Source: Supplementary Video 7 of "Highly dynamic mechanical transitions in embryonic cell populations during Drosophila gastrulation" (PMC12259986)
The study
The authors use line-scan Brillouin microscopy coupled to a fluorescence light-sheet microscope to map the Brillouin shift (BS), used as a proxy for the longitudinal modulus, a material property, in cell populations of living Drosophila embryos during gastrulation.

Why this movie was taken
To look at the subcellular distribution of high BS values on the ventral side, where the mesoderm forms. Living untreated embryo in cross-section (YZ reslice, average of two slices), ventral at top. Top left: membranes (CaaX-eGFP, magenta). Top right: nuclei (H2Av-mRFP, cyan) with thresholded BS pixels overlaid in yellow. Bottom left: BS map, colour scale 4.98 (dark) to 5.22 GHz (yellow). Bottom right: same map with the thresholded pixels (labelled largest 4% BS) outlined in white; the threshold was set using the end of cellularisation as reference. Printed clock runs from -4.23 to 29.69 min, 17 frames, about 2.1 min apart; stage labels are printed at top. Scale bar probably 50 µm (not confirmed for this movie).

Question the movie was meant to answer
Where, relative to membranes and nuclei, are the highest BS values found, and does their distribution change over time?

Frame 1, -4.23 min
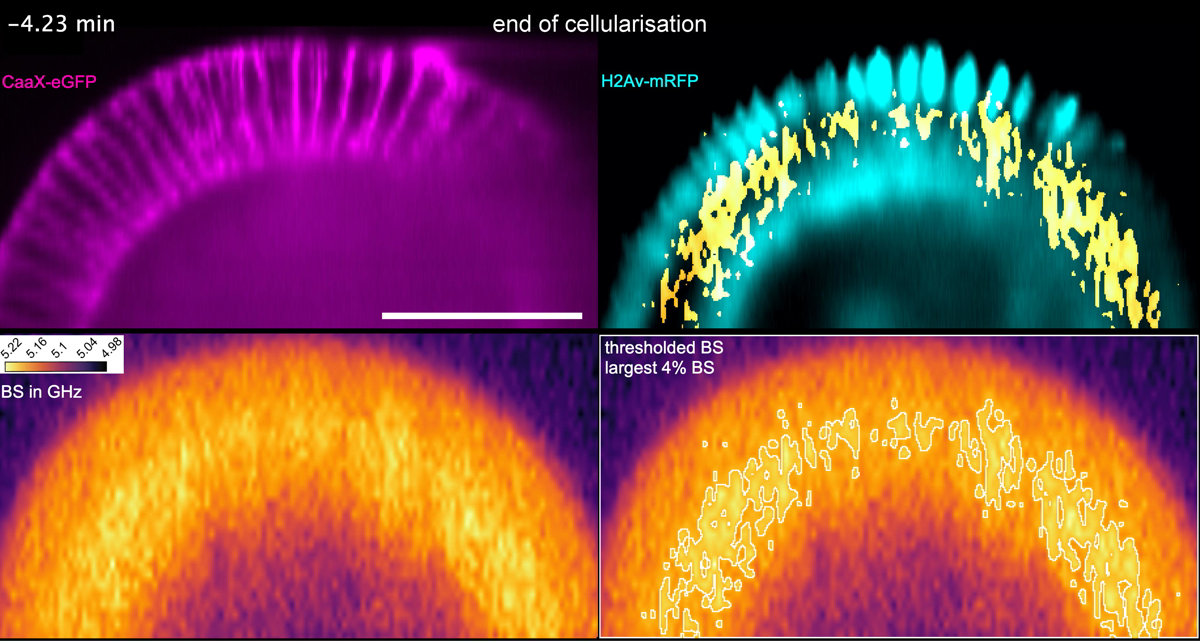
The embryo is finishing cellularisation, when membrane furrows have partitioned the peripheral syncytial cytoplasm into a single sheet of tall columnar cells around the yolk. CaaX-eGFP lines these cells' long lateral membranes, and H2Av-mRFP marks elongated nuclei near their apical ends. The diffuse H2Av signal basally is probably histone stored on lipid droplets, as known from other work, rather than a second row of nuclei.

In Drosophila generally, Twist and Snail specify the ventral cells as mesoderm. Apical actomyosin then constricts them, and they lengthen, shorten and fold inward as the ventral furrow. The experiment asks whether their material properties change along the way, and in which part of the cell. BS reports a high-frequency longitudinal modulus, which also depends on water content and refractive index, so it is not a direct readout of stiffness or tension.

No furrow has formed yet. The highest BS lies mostly in the cytoplasm just basal to the nuclei, with little overlap with them, while the apical surface and yolk are lower. This band is dense in the flanks but thin and patchy in the ventral cells. It does not trace individual membranes, which suggests a cytoplasmic source such as microtubules or packed organelles, though neither is labelled here.

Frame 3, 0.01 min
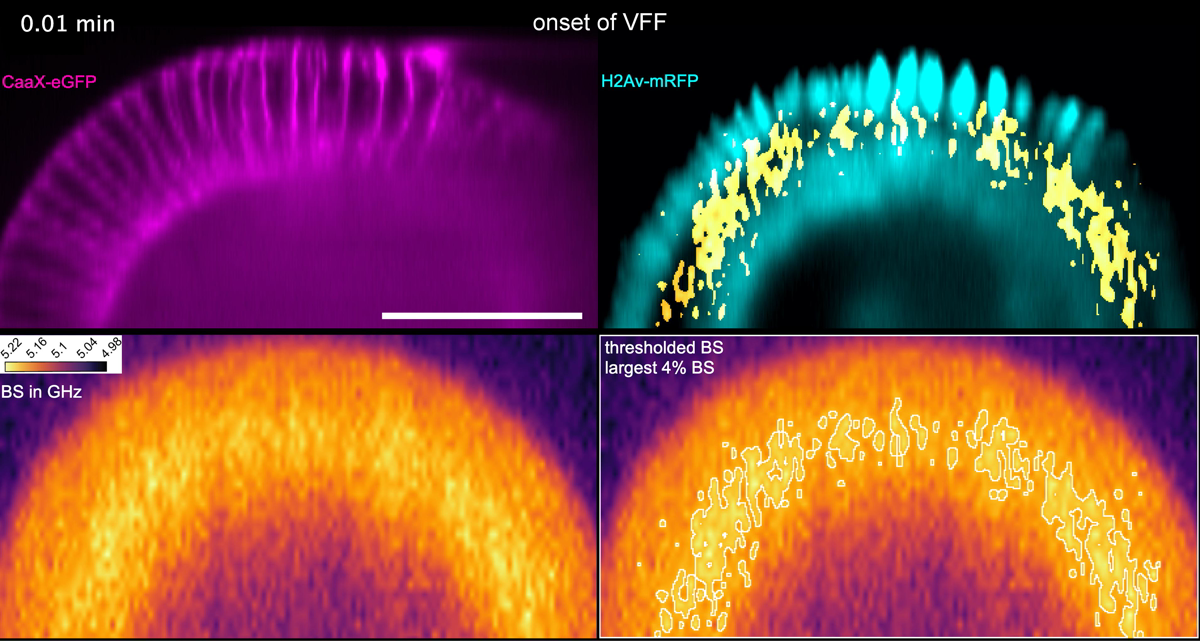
The ventral cells have reached the labelled onset of ventral furrow formation, but mostly keep their pre-gastrulation architecture. The apical surface is still smoothly curved, with no indentation, and the nuclei remain near the apical ends. The basal edge of their CaaX-eGFP signal now lies about 4 µm deeper than at -4.23 min, so these cells are probably finishing membrane growth or starting to lengthen. The weaker basal H2Av signal adds little, because H2Av dims in the yolk as well.

In other work, Twist-driven Rho signalling recruits pulsed apical myosin at about this stage, before the tissue visibly bends. Myosin is not labelled here.

The highest BS still occupies the subnuclear cytoplasm, dense in the flanks (though a little thinner on one side) and sparse ventrally. A few ventral patches now lie just below, or slightly overlap, nuclei near the midline, but this band thinned and then partly refilled over the interval, so it is not yet a clear ventral rise. Whatever sets high BS in this zone therefore persists through the transition, with no detectable new apical maximum.

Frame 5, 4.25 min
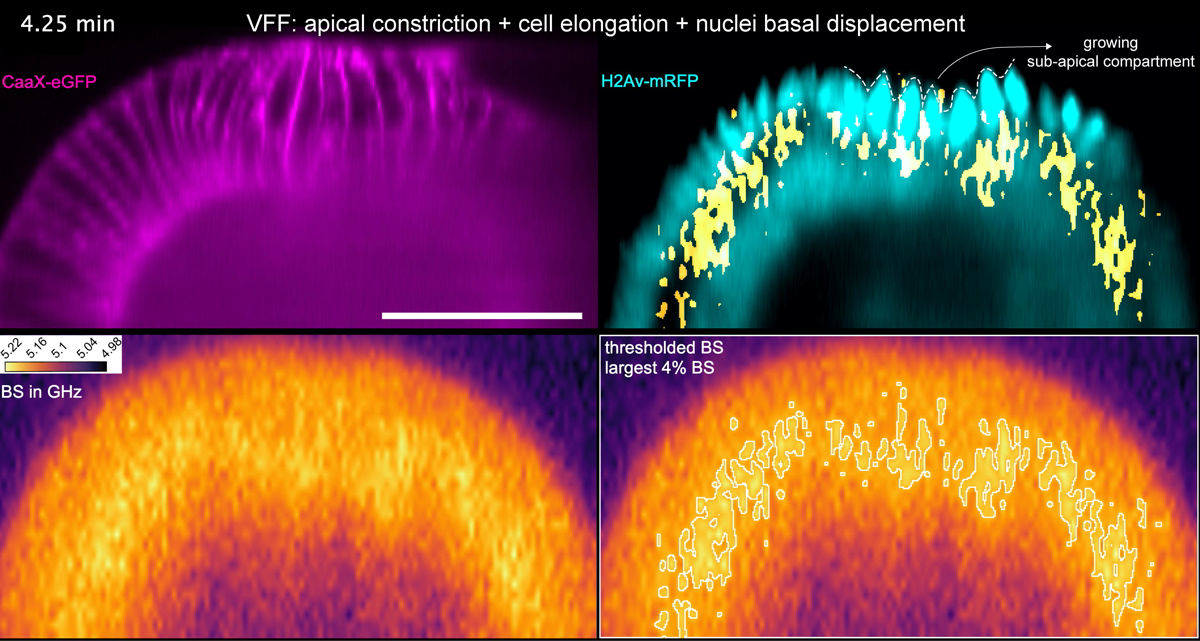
The ventral cells have begun apical constriction. Their CaaX-eGFP-lined membranes crowd and tilt together apically near the midline, while the cell bodies widen below. The central nuclei had already sunk by up to about 3 µm at 2.13 min and now lie unevenly about 4-8 µm lower, leaving the staggered outline of a growing sub-apical compartment; the flank nuclei barely moved. In other work, pulsed, ratchet-like actomyosin constriction at nearly constant cell volume drives cytoplasm basally, lengthening the cells and carrying nuclei along (PMC7054018). Cell-to-cell differences in constriction probably explain the stagger. No deep furrow is visible yet.

The high-BS material is still mostly subnuclear. The ventral band filled in at first, then broke into patches reaching deeper as the nuclei descended, so it may be displaced with the nuclei by the same flow. Some patches now overlap nuclei or lie between them, and a few specks sit in the new sub-apical space. The unthresholded BS there has also risen by about 0.01 GHz since onset, while the same depth in neighbouring cells stayed level, so a real but weak sub-apical rise has probably begun in the constricting cells. Part of it may simply reflect cytoplasm replacing nuclei. The flank band has meanwhile started to thin.

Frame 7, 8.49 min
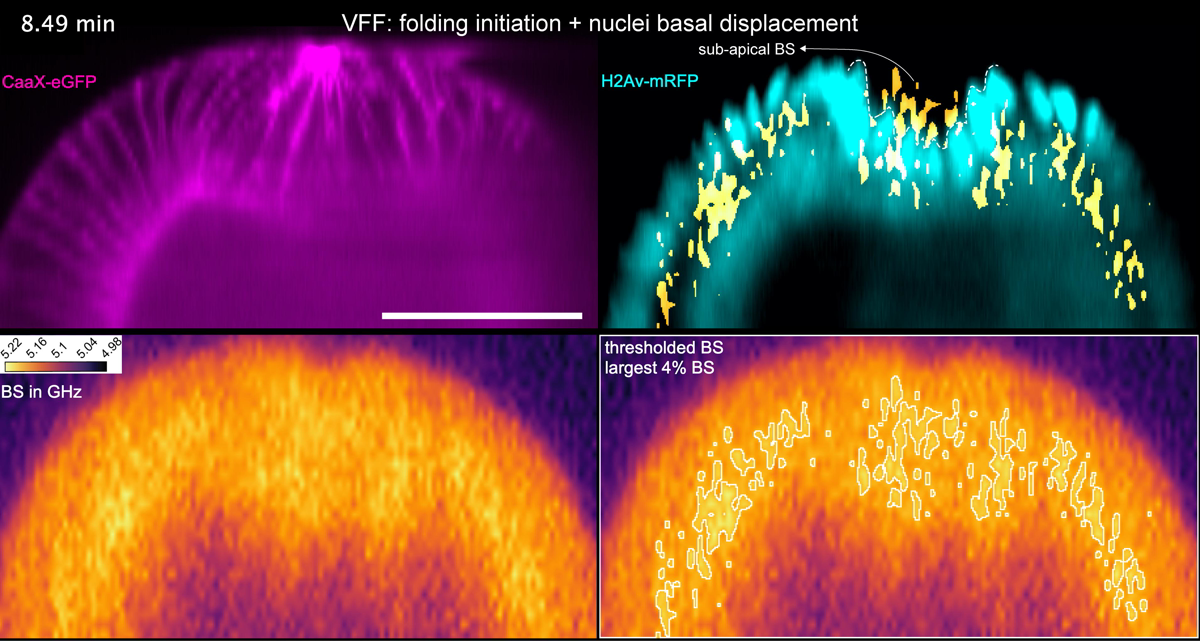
The ventral cells have constricted enough to start bending the sheet. Their apical membranes converge on a dense CaaX-eGFP focus at the midline, with lateral membranes fanning out below it as the cells become wedge-shaped, and the surface there now dips slightly. The central nuclei have sunk together between neighbours that stayed apical, turning the ragged sub-apical space into one broad pocket.

High BS now enters that pocket in force: a few specks by about 6 min, then a clear cluster above the nuclei. Basal flow alone does not explain this, because the signal appears where nuclei have left. Sub-apical microtubules or crowded cytoplasm and organelles are plausible sources; actomyosin is less so, as most of the signal lies below the apical surface, though edge blurring could hide a rise there. Subnuclear patches persist ventrally, so within the mesoderm high BS is spreading rather than relocating. The flanks do the opposite: their subnuclear band has lost about two-fifths of its high-BS area since 4.25 min, on both sides, so the rise is confined to the folding cells.

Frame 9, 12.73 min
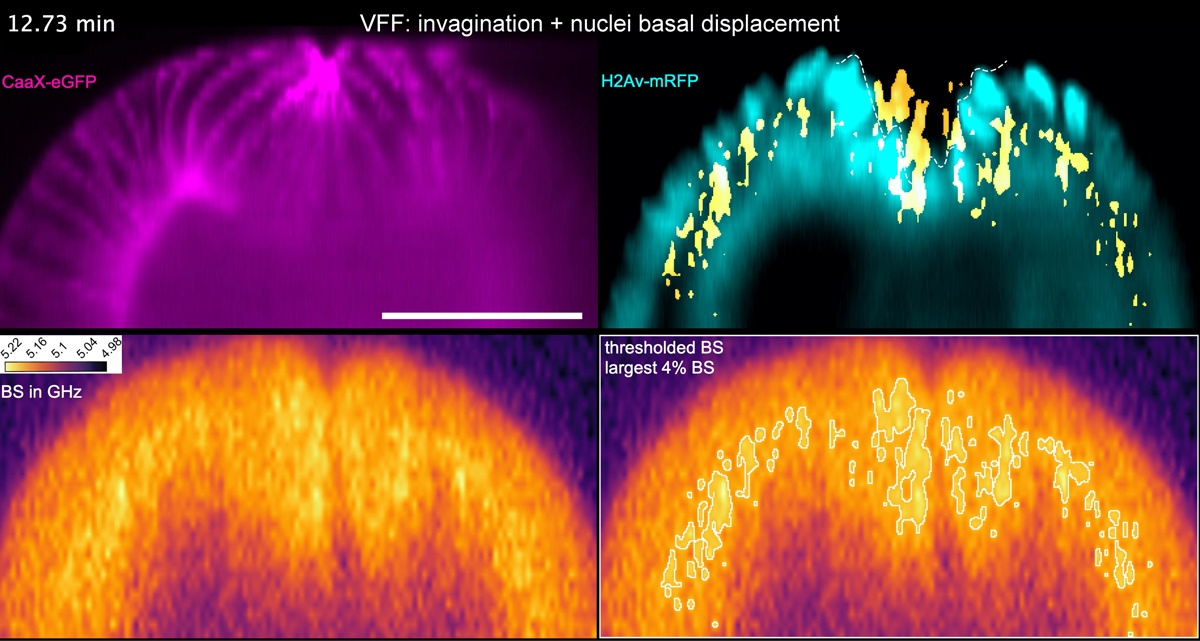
The ventral cells now turn apical constriction into invagination. The CaaX-eGFP focus, only slightly dipped at 8.49 min, becomes a distinct notch, and neighbouring cells' membranes arc towards it, suggesting that the constricting midline is pulling them in. Central nuclei keep sinking, deepening the sub-apical pocket from flat-bottomed to a narrower V. This fits continued lengthening of the constricted cells, although their basal ends are too blurred to measure.

The sub-apical high BS persists and grows from scattered clusters into elongated patches. By 12.73 min the patches on one side nearly join the deeper ones in a column, so high BS now spans much of these cells' height and overlaps some deep nuclei. The BS map shows that this column is one of a pair: since about 10.6 min a weaker band has faced it across a low-BS cleft running in from the notch, each about 5 µm from the cleft. High BS therefore builds in cells on both sides of the furrow, and only its strength is unequal, for which optical distortion near the notch is a possible cause. The apical-basal alignment is compatible with microtubules or compacted cytoplasm, neither of which is labelled.

The flank band refilled slightly on one side at 10.61 min, but both flanks end the interval sparser, so its loss continues.

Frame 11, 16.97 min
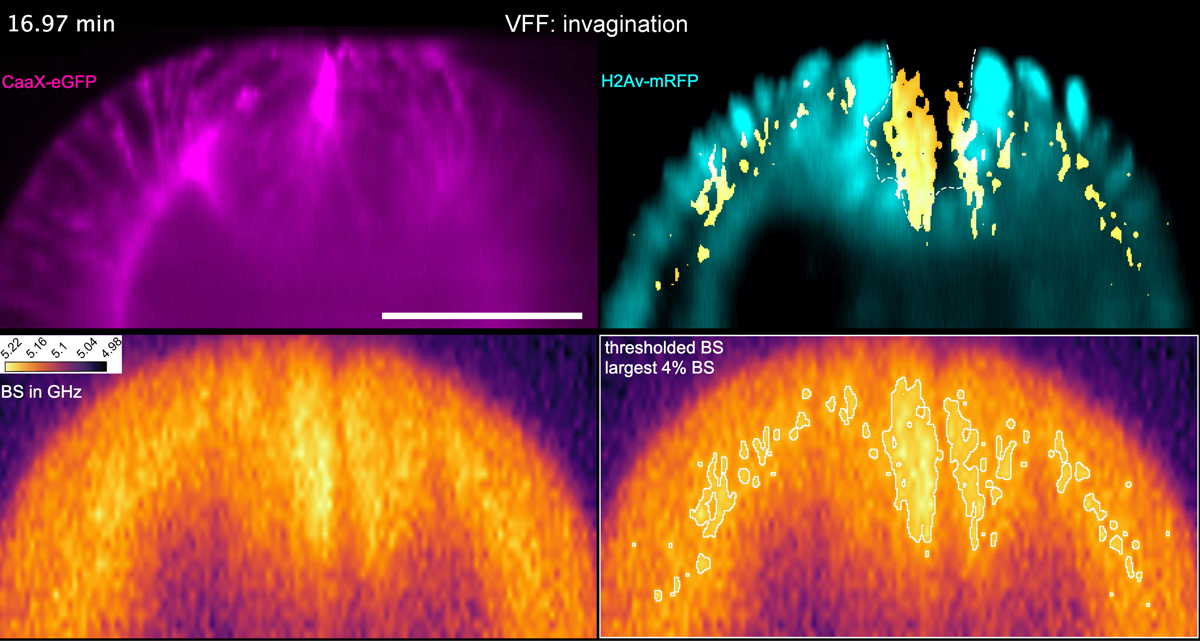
The ventral cells are now internalising: the CaaX-eGFP notch has closed and deepened into a narrow midline streak, consistent with apical surfaces being drawn inward and pressed together. The bordering cells keep their nuclei apical and close in on the furrow, narrowing the gap between them from about 29 to 20 µm, while the central nuclei sink further, so the pocket becomes deeper and flat-bottomed rather than V-shaped.

High BS consolidates in these folding cells and reaches its greatest extent and its highest values so far. The patches beside the midline fused by about 15 min into one solid column, now about 39 µm tall and 8 µm wide. The partner across the low-BS cleft was broad at about 15 min and has since narrowed to a thin strip. The column extends well below the membrane streak and now overlaps the H2Av signal less, which argues against chromatin or apical actomyosin as the main source. Apical-basal microtubules or laterally compressed cytoplasm remain plausible. In the flanks the subnuclear band keeps shrinking, to about a fifth of its starting area, so high BS declines there while it builds in the mesoderm.

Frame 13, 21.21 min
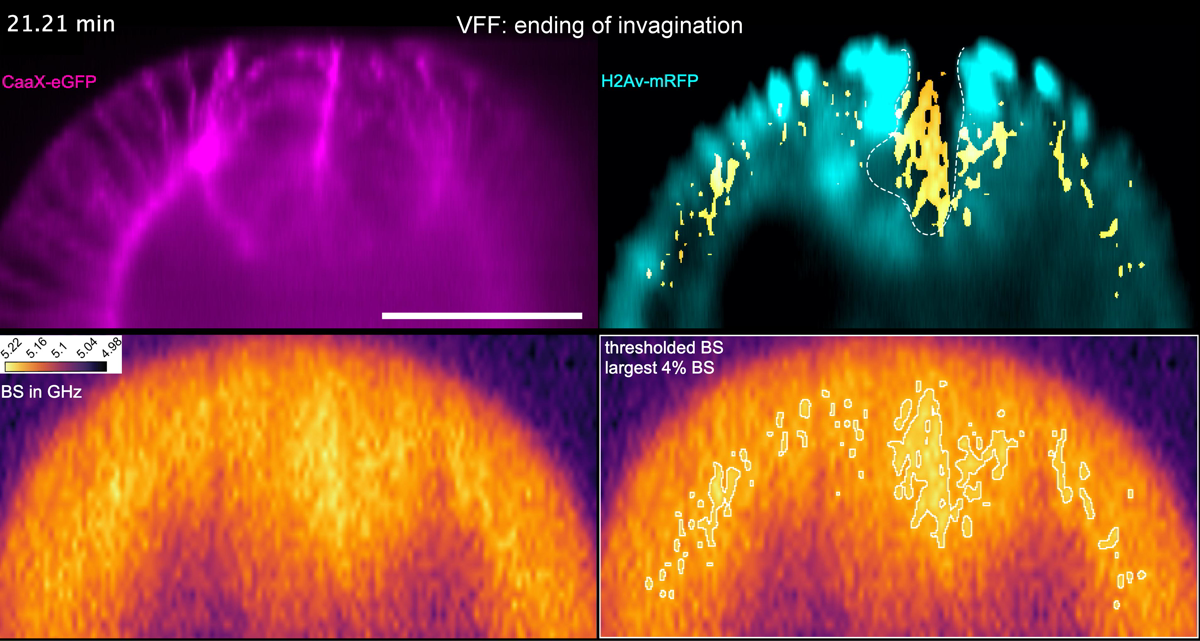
The mesoderm cells are completing internalisation: the CaaX-eGFP streak has become thinner and deeper, as expected of apical surfaces pressed face to face along a longer fold. The bordering cells, nuclei still apical, have narrowed the gap above it from about 20 to 13 µm. The nuclear outline is now flask-shaped, with a tight neck and a bulge below to one side, suggesting that the internalised cells are spreading their nuclei around the fold. A sharper membrane line curving beneath that side is probably part of their basal boundary. In other work, shortening of these cells helps drive this phase, but their heights are not resolved here.

High BS persisted in a solid column until about 19 min, then lost about a fifth of its area and became perforated, keeping its depth. Its partner had already fragmented, leaving patches beside and below the bordering nuclei, and the column has shifted slightly to lie along the membrane streak, probably as the two sides of the fold close together. The mesodermal rise therefore seems to be starting to decline as folding ends, through microtubule rearrangement or relaxing cytoplasmic compaction, although optical loss deep in the fold could contribute. Only scattered subnuclear patches remain in the flanks.

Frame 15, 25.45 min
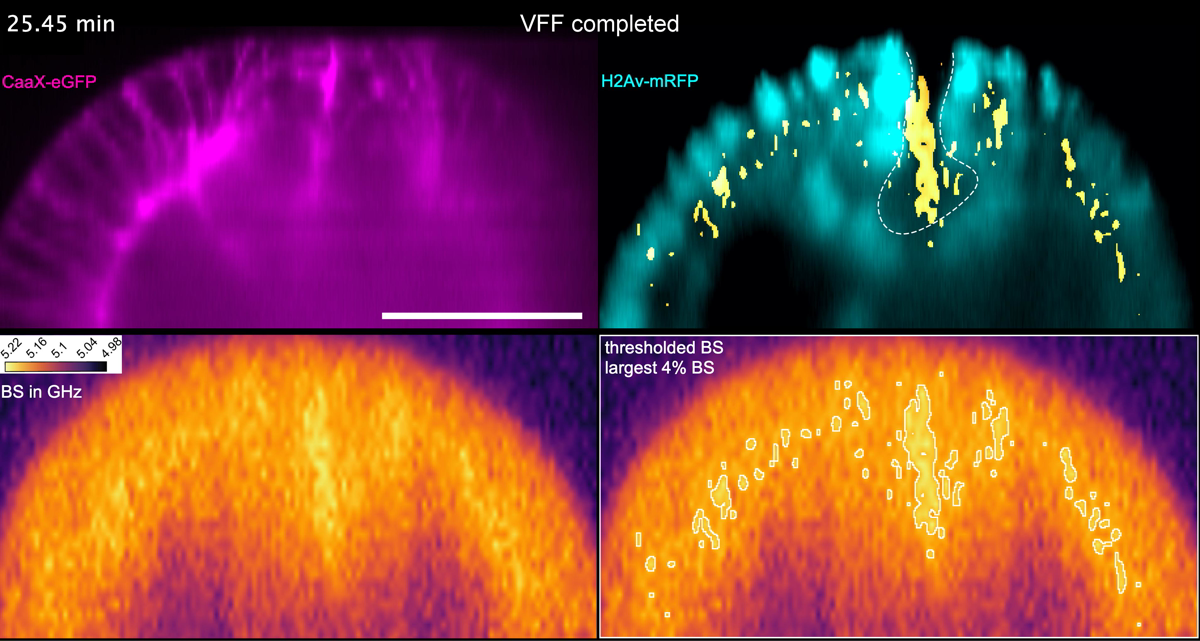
The mesoderm cells are now inside, and the labelled end of furrow formation comes with tighter closure rather than further descent. The bordering nuclei closed in mainly before about 23 min, narrowing the gap near the surface from about 13 to 10 µm; since then only the neck just below has tightened. Below it, the nuclear outline, previously bulging to one side, now widens on both, probably as internalised nuclei spread around the fold. A bright CaaX-eGFP segment near the surface continues into a fainter deep streak, consistent with apposed apical surfaces.

High BS keeps declining, by narrowing rather than by uniform fading: the column has lost about a third of its area since 21.21 min and its ragged edges, while the remaining core is more solid, about as high in BS as before, and nearly as deep. It still lies roughly along the membrane streak with few nuclei inside it, fitting sub-apical microtubules or cytoplasm pressed together from both sides as the material around them reverts. Apical membrane or cortex cannot be excluded at this resolution. The flanks keep only sparse subnuclear patches, with little further net change.

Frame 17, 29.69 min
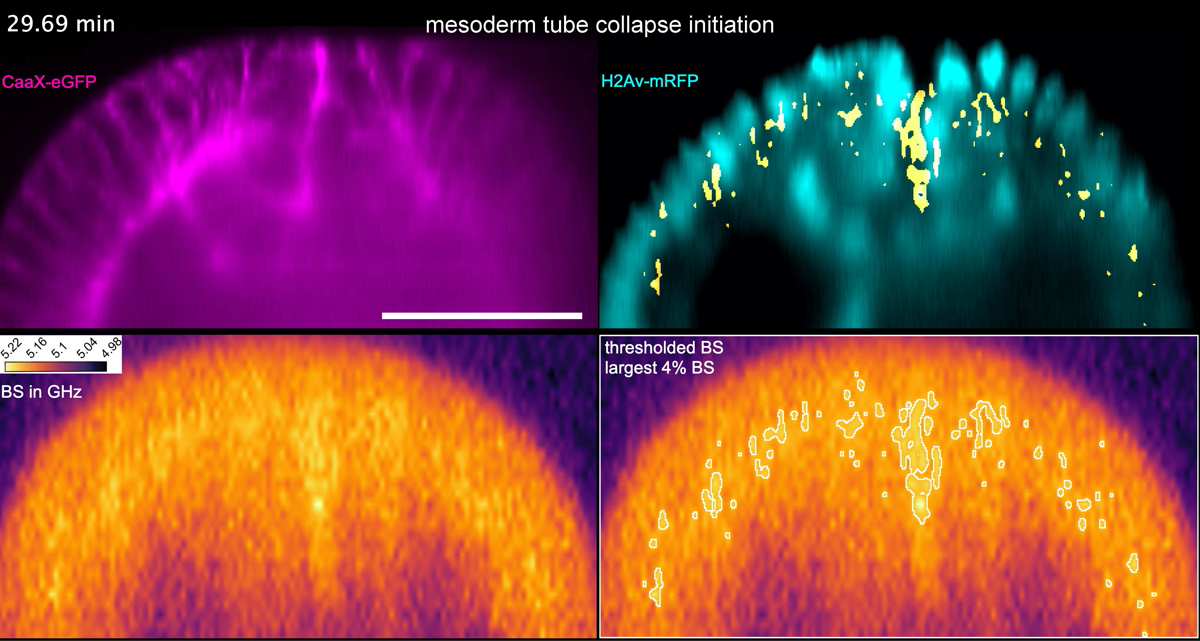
The mesoderm cells have finished folding into an internal tube, and the labelled start of its collapse brings no obvious loss of architecture yet. The bordering ectodermal nuclei narrow the gap above the furrow further, to about 7 µm. The deep end of the CaaX-eGFP streak brightens and hooks sideways, still joined to the surface by a fainter stretch, while deep H2Av-marked nuclei flank it on both sides. A diffuse H2Av streak has also strengthened between the fold's base and the yolk; its source is unclear. In other work, tube collapse depends on FGF signalling before the mesoderm flattens and spreads, and mitosis is not essential for making the layer (PMC3634451); none of these is visible here.

The high-BS column lost about half its remaining area by about 27.5 min, then broke into two main pieces without further net loss. Its strongest spot now lies near the deep end of the membrane streak. This continues the decline under way since about 19 min, and microtubule rearrangement or easing cytoplasmic compaction could explain it. The flanks retain about a tenth of their starting high-BS area. Across the movie, then, the mesoderm adds a transient high-BS zone to its sub-apical cytoplasm as it folds, while the subnuclear flank band steadily dwindles.

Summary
The presumptive mesoderm folds inward as its ventral cells constrict apically, which in other work is driven by Twist-dependent actomyosin. At -4.23 min the cells formed a columnar sheet with apical nuclei, and the highest BS lay in a subnuclear band that was dense in the flanks and patchy ventrally. By 4.25 min the ventral apices were crowding and their nuclei sinking unevenly, opening a sub-apical compartment in which BS had begun to rise weakly. High-BS clusters filled this space from about 8.5 min, as the sheet began to bend. By 12.73 min a notch had formed and high BS lined both sides of it unequally; the stronger side nearly spanned these cells' height and became a solid column by about 15-17 min, when BS peaked. From about 19 min the column shrank, from about 320 to 170 µm² by 25.45 min, and it was broken up by 29.69 min, when the membranes marked a closed midline fold and deep nuclei flanked it. Meanwhile the flank band lost about nine-tenths of its area, mostly before 17 min. Folding and the local BS rise coincide, but this movie does not show that either causes the other.

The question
The highest BS first lies in cytoplasm basal to the nuclei, not along individual membranes or mainly in chromatin (-4.23 min). In folding mesoderm it also appears in the sub-apical compartment above the descending nuclei (weakly at 4.25, clearly at 8.49 and 12.73 min), becomes a midline column (peak 16.97 min), then shrinks around the apposed membranes (21.21-29.69 min). Its distribution therefore does change: a transient mesodermal rise is added while the original flank pattern fades. The movie answers this clearly at the compartment level but only partly below it: blur, thresholding and one embryo prevent separating cortex from nearby cytoplasm. It does not identify the source. In companion movies of this study, a second embryo shows the same rise on both sides of the furrow, peaking at about 17 min, and labelled F-actin and myosin concentrate at the apical focus while high BS lies mainly below it. Under Colcemid, which depolymerises microtubules, the sharp column seen in the control is missing, but that embryo also fails to fold deeply. Microtubules are thus the favoured candidate, helped by their known tendency to align with cell shape beneath the apex (PMC5093320), but cytoplasmic compaction is not excluded.

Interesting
First, CaaX-eGFP builds a bright basal focus beside the fold (12.73 and 21.21 min) without a matching high-BS cluster. Converging basal membranes may therefore be insufficient to raise BS. Confidence is moderate, since scattering and depth could lower BS there. Membrane-density measurements with refractive-index imaging would test this.

Second, flank high BS falls steadily from -4.23 to about 17 min and stays low. Ectodermal cytoplasm may become more compliant or hydrated, perhaps as its subnuclear microtubules reorganise. Calibration drift is unlikely, because BS of the surrounding medium stayed constant, the yolk did not fall, and the flanks of the second embryo fall too. Confidence is moderate to high in the fall and low in its cause, because tissue moving through the section could contribute. Tracking the same ectoderm cells with BS and live tubulin imaging would test this.

Third, the final strongest spot sits near the deep end of the membrane streak. It could mark residual sub-apical microtubules, or junctions and cytoplasm compressed at the fold tip. Confidence is low, given one frame, one embryo and a tiny region. Imaging tubulin and E-cadherin with BS, then acutely depolymerising microtubules after folding, would help separate these.

